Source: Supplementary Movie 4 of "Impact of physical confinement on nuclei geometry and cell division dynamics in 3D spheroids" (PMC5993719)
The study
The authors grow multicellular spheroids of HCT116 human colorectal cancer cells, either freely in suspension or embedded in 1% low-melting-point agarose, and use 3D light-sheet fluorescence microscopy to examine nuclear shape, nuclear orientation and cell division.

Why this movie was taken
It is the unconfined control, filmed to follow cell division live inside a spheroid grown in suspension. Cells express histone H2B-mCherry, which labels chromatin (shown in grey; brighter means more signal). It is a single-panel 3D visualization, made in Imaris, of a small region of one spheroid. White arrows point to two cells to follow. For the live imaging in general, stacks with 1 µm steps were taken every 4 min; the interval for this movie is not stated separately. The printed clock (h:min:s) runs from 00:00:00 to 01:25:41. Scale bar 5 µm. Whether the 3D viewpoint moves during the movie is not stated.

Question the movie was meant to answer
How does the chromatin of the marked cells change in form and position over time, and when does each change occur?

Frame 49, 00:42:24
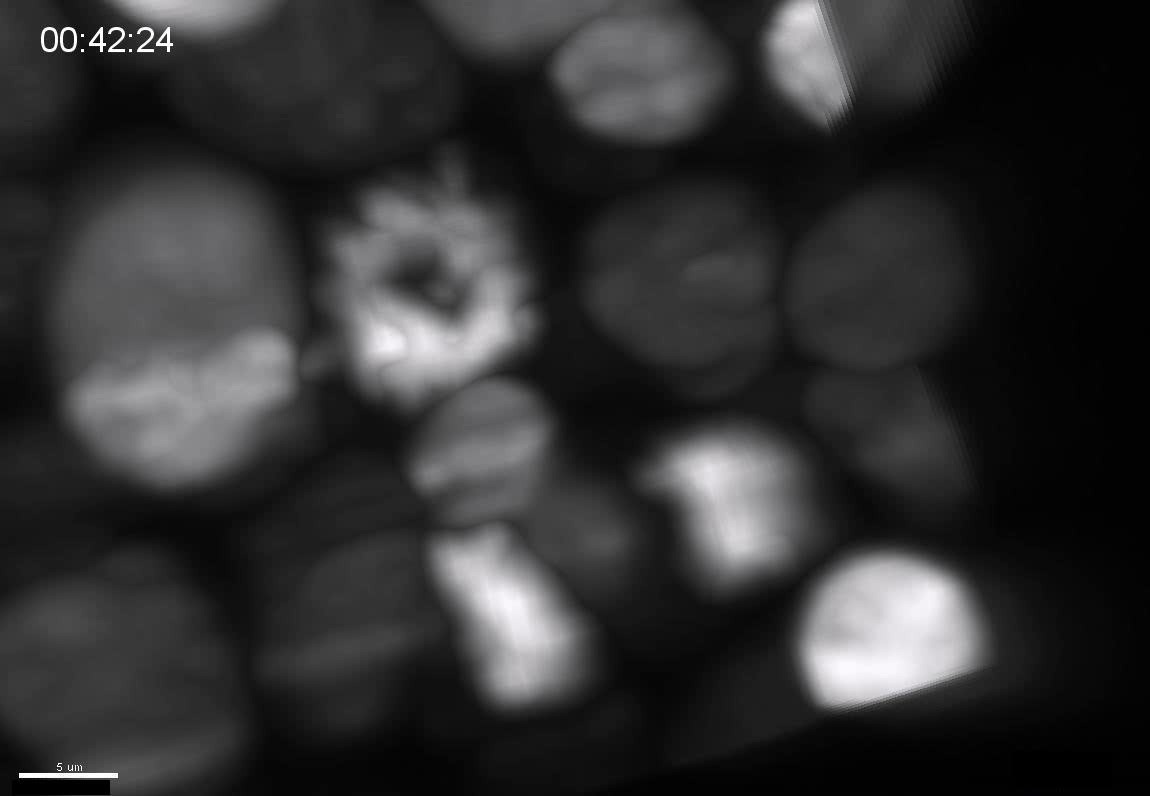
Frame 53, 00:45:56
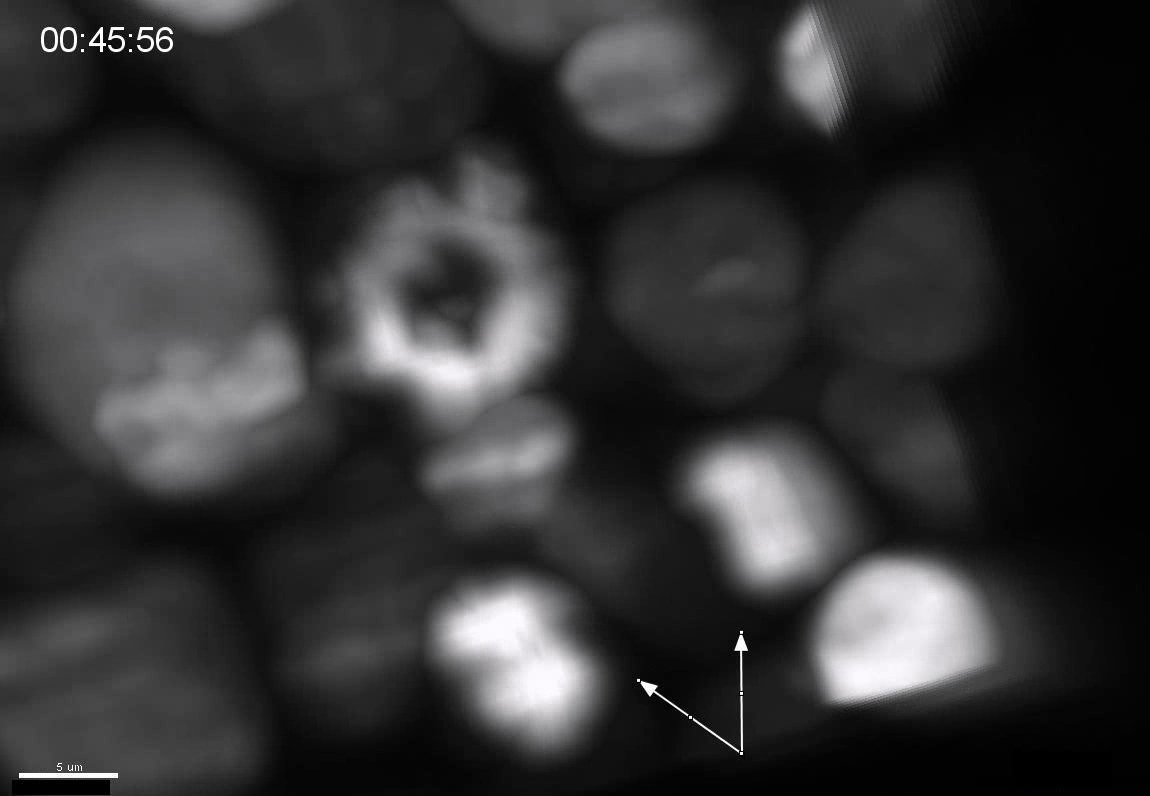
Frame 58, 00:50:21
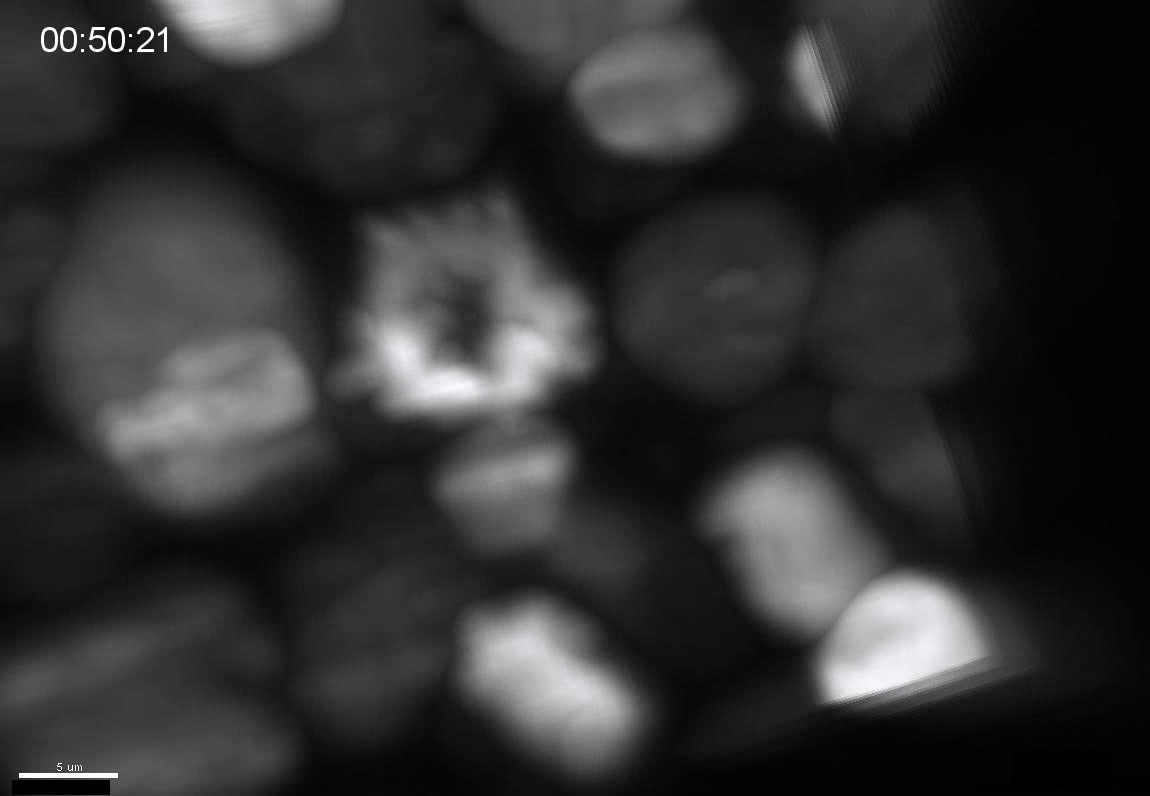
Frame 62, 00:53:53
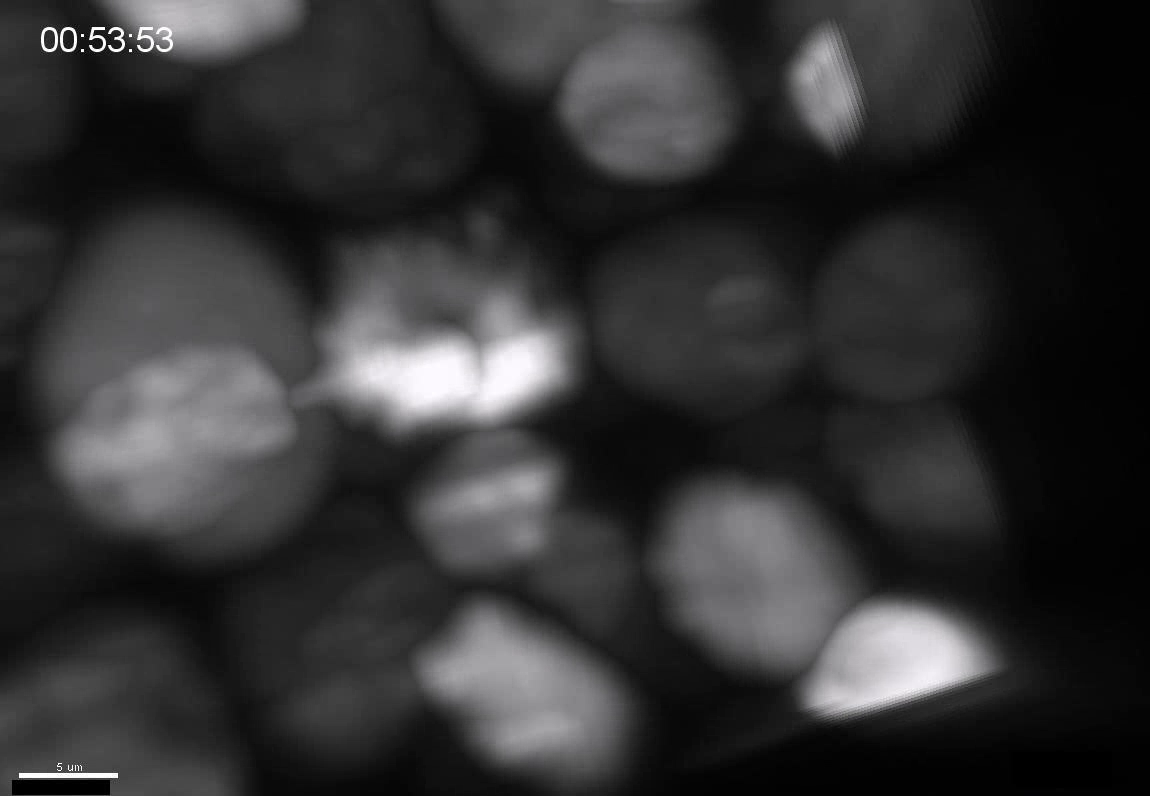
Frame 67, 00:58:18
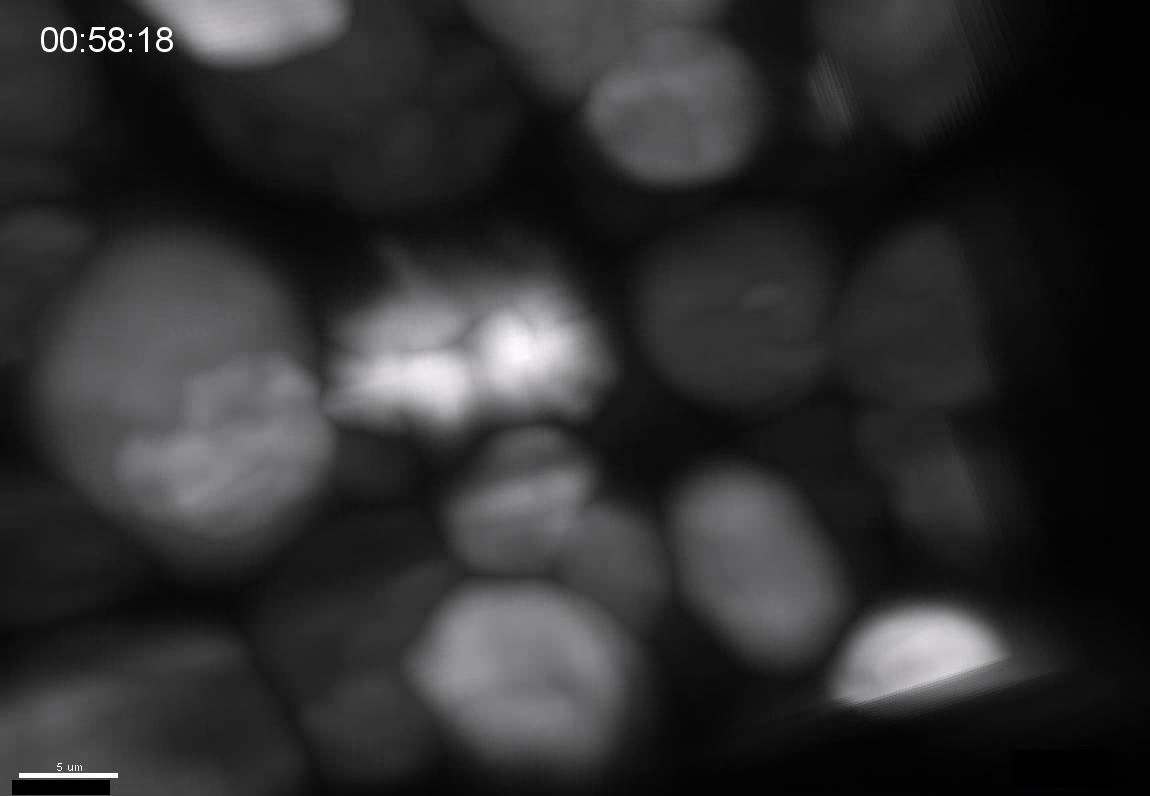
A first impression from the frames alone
A faint chromatin body may stay off the plate until shortly before anaphase. Seen: the ring's clearing contains a small, faint body at 42:24-48:35. Once the ring looks more edge-on (53:53-55:39), a faint detached spot about 1.5-2 µm wide lies roughly 7 µm from the bright bar. A similar spot is visible at 1:01:50-1:03:36, but none is evident at 1:09:47. Inference: both could be one chromosome near a spindle pole, which would lie in the clearing when viewed down the axis and off the plate when viewed from the side. The notes do not follow this body or give its fate. In human cells generally, an unattached kinetochore holds the checkpoint on, so the chromosome either congressed in the last one or two acquisitions or was attached wrongly and risked missegregation. Arm tips, debris or a fragment from another cell are alternatives, and the identity between frames is unproven.

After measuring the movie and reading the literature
Faint spots near a dividing cell's chromosomes
In one dividing cell, a faint chromatin-like spot lies off the chromosome plate at two of eight time points before and around division, but the two sightings cannot be joined into one track or shown to be a whole chromosome.

Human chromosomes do not all reach the metaphase plate together. The first reader suggested that one chromosome in the upper cell stayed near a spindle pole until shortly before anaphase. The decisive tests, raw z-stacks and pole or kinetochore labels, cannot be run here, so identity stays open.

The movie repeats each rendered volume, leaving eight time points for one cell. A small feature is in the ring's clearing at two of them, 42:24 and 45:56, and is weak by 50:21. An off-plate spot appears at two others. At 53:53 a compact spot, 1.7 um wide, lies just outside the faint rim of the tilted ring. At 58:18 no compact spot is found at three predicted positions, where injected spots gave a clear rise, though a broad haze there leaves a blurred or hidden body possible. At 1:01:50 a spot with half the signal lies 6.3 um from the plate's centre, close to the division axis. By eye, the next time point is early anaphase.

The sightings do not form a track. Corrected for neighbours' motion, the clearing feature would be about 5.8 um from the 53:53 spot (from a check shifts), and the 53:53 spot misses the later one by 1.8-2.9 um. Rotation of the ring could explain some of this. The nearest fit for the 53:53 spot is a tip on the ring's upper rim at 50:21, which lands 0.14 um away after correction; chance does that about 1% of the time. However, neighbours disagree, and the same correction misses other tips by up to 25-34 pixels in earlier steps. I therefore hold a rim chromosome at only about 45%.

The 1:01:50 spot could be an unaligned chromosome, an arm, debris or an optical tail. Its axial position favours a chromosome; its dimness, shallow separation and mid-rank among dim blobs count against. Movie 7 shows hourglass lobes at a ring's edge, and Movie 5 shows faint bodies beside a dividing cell. Its absence in anaphase is uninformative, because a spot that dim was missed in the injection test.

A late chromosome would be ordinary. The lower cell has a detached body at 22:05 that is no longer detached by 30:02. In HCT116 cells with this marker, even mock-treated cells that missegregate have long prometaphases and short metaphases, and passage near a pole is a normal route. The source paper does not mention such bodies in what I read.

Seen: faint spots at two of eight time points. Untested: whether either is a chromosome, and its attachment and fate. Raw stacks at 53:53, 58:18 and 1:01:50 would settle it. Interest is low.

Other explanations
1. One late-congressing chromosome, lumen then off plate (whole chain about 10%; B alone an unaligned chromosome about 22%). For: B lies 6.3 um from the plate centroid, only 0.2 um off centre, near the division axis, one time point before anaphase; chromosome-like width; the lower cell has a similar detached body at 22:05 (1.35 x 1.73 um), not detached by 30:02; ring tilting could carry a near-pole body this way. Against: the lumen feature is weak by 50:21; drift-corrected from 45:56 it should be at (446,333), about 5.8 um from A (from a check shifts), so only rotation rescues the link; no compact spot at 58:18; A-to-B miss 1.8-2.9 um; B is only 0.54% of rendered signal.
2. Optical tail or rendering effect of the anisotropic stack (about 15% for either spot). For: Movie 7 shows paired hourglass lobes at a ring's edge; B is dim with a shallow saddle. Against: A is compact and round; view direction relative to the optical axis unknown, so untested.
3. Debris or another cell's chromatin (about 12%). For: faint round bodies lie beside the dividing cell in Movie 5 over many time points; B ranks only sixth among dim blobs in its frame. Against: those persist, these come and go.
4. Noise or compression (under 5%). Each spot is stable within its hold, which excludes codec noise only, because the same volume is shown repeatedly.

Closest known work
Nearest, opened: PMC6359495 (passages and Results). HCT116 H2B-mCherry cells in flat culture: cells that missegregate, including mock-treated ones, have longer prometaphase and shorter metaphase; late-aligning chromosomes, followed in HeLa, tend to lag. Same line and marker, same proposed event; differs in being 2D, quantified, with fate followed. What is left as new here: at most one possible example in an unconfined spheroid, without fate.
PMC9101661 (passages): review; 10-20% of chromosomes take a polar route and can align late.
PMC5438690 (passages): mitosis in spheroids of HeLa and other lines; alignment appears correct, lagging chromosomes often seen in HeLa spheroid anaphases; no late-aligning chromosome in passages read.
PMC9066052 (abstract only): misaligned chromosomes wrapped in membranes delay mitosis.

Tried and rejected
Counting frames as independent: rejected, they are holds. Phase-correlation registration: inconsistent shifts, replaced by template matching, whose own neighbour shifts still disagree. Rim-tip matching as proof: rejected, since it misses by up to 25-34 px in earlier steps. Joining A to B: rejected, 35-57 px miss. Lumen-body fits: ran onto the ring wall. Absence at 1:06:15 and 1:09:47 as proof of congression: rejected after injection tests. A faint body above the upper daughter at 1:22:09-1:25:41 as a micronucleus: a likely neighbour, beside the adjoining nucleus and enlarging as the view shifts, not excluded in 3D. Signal share as a chromosome count: rejected, rendering mode unknown.

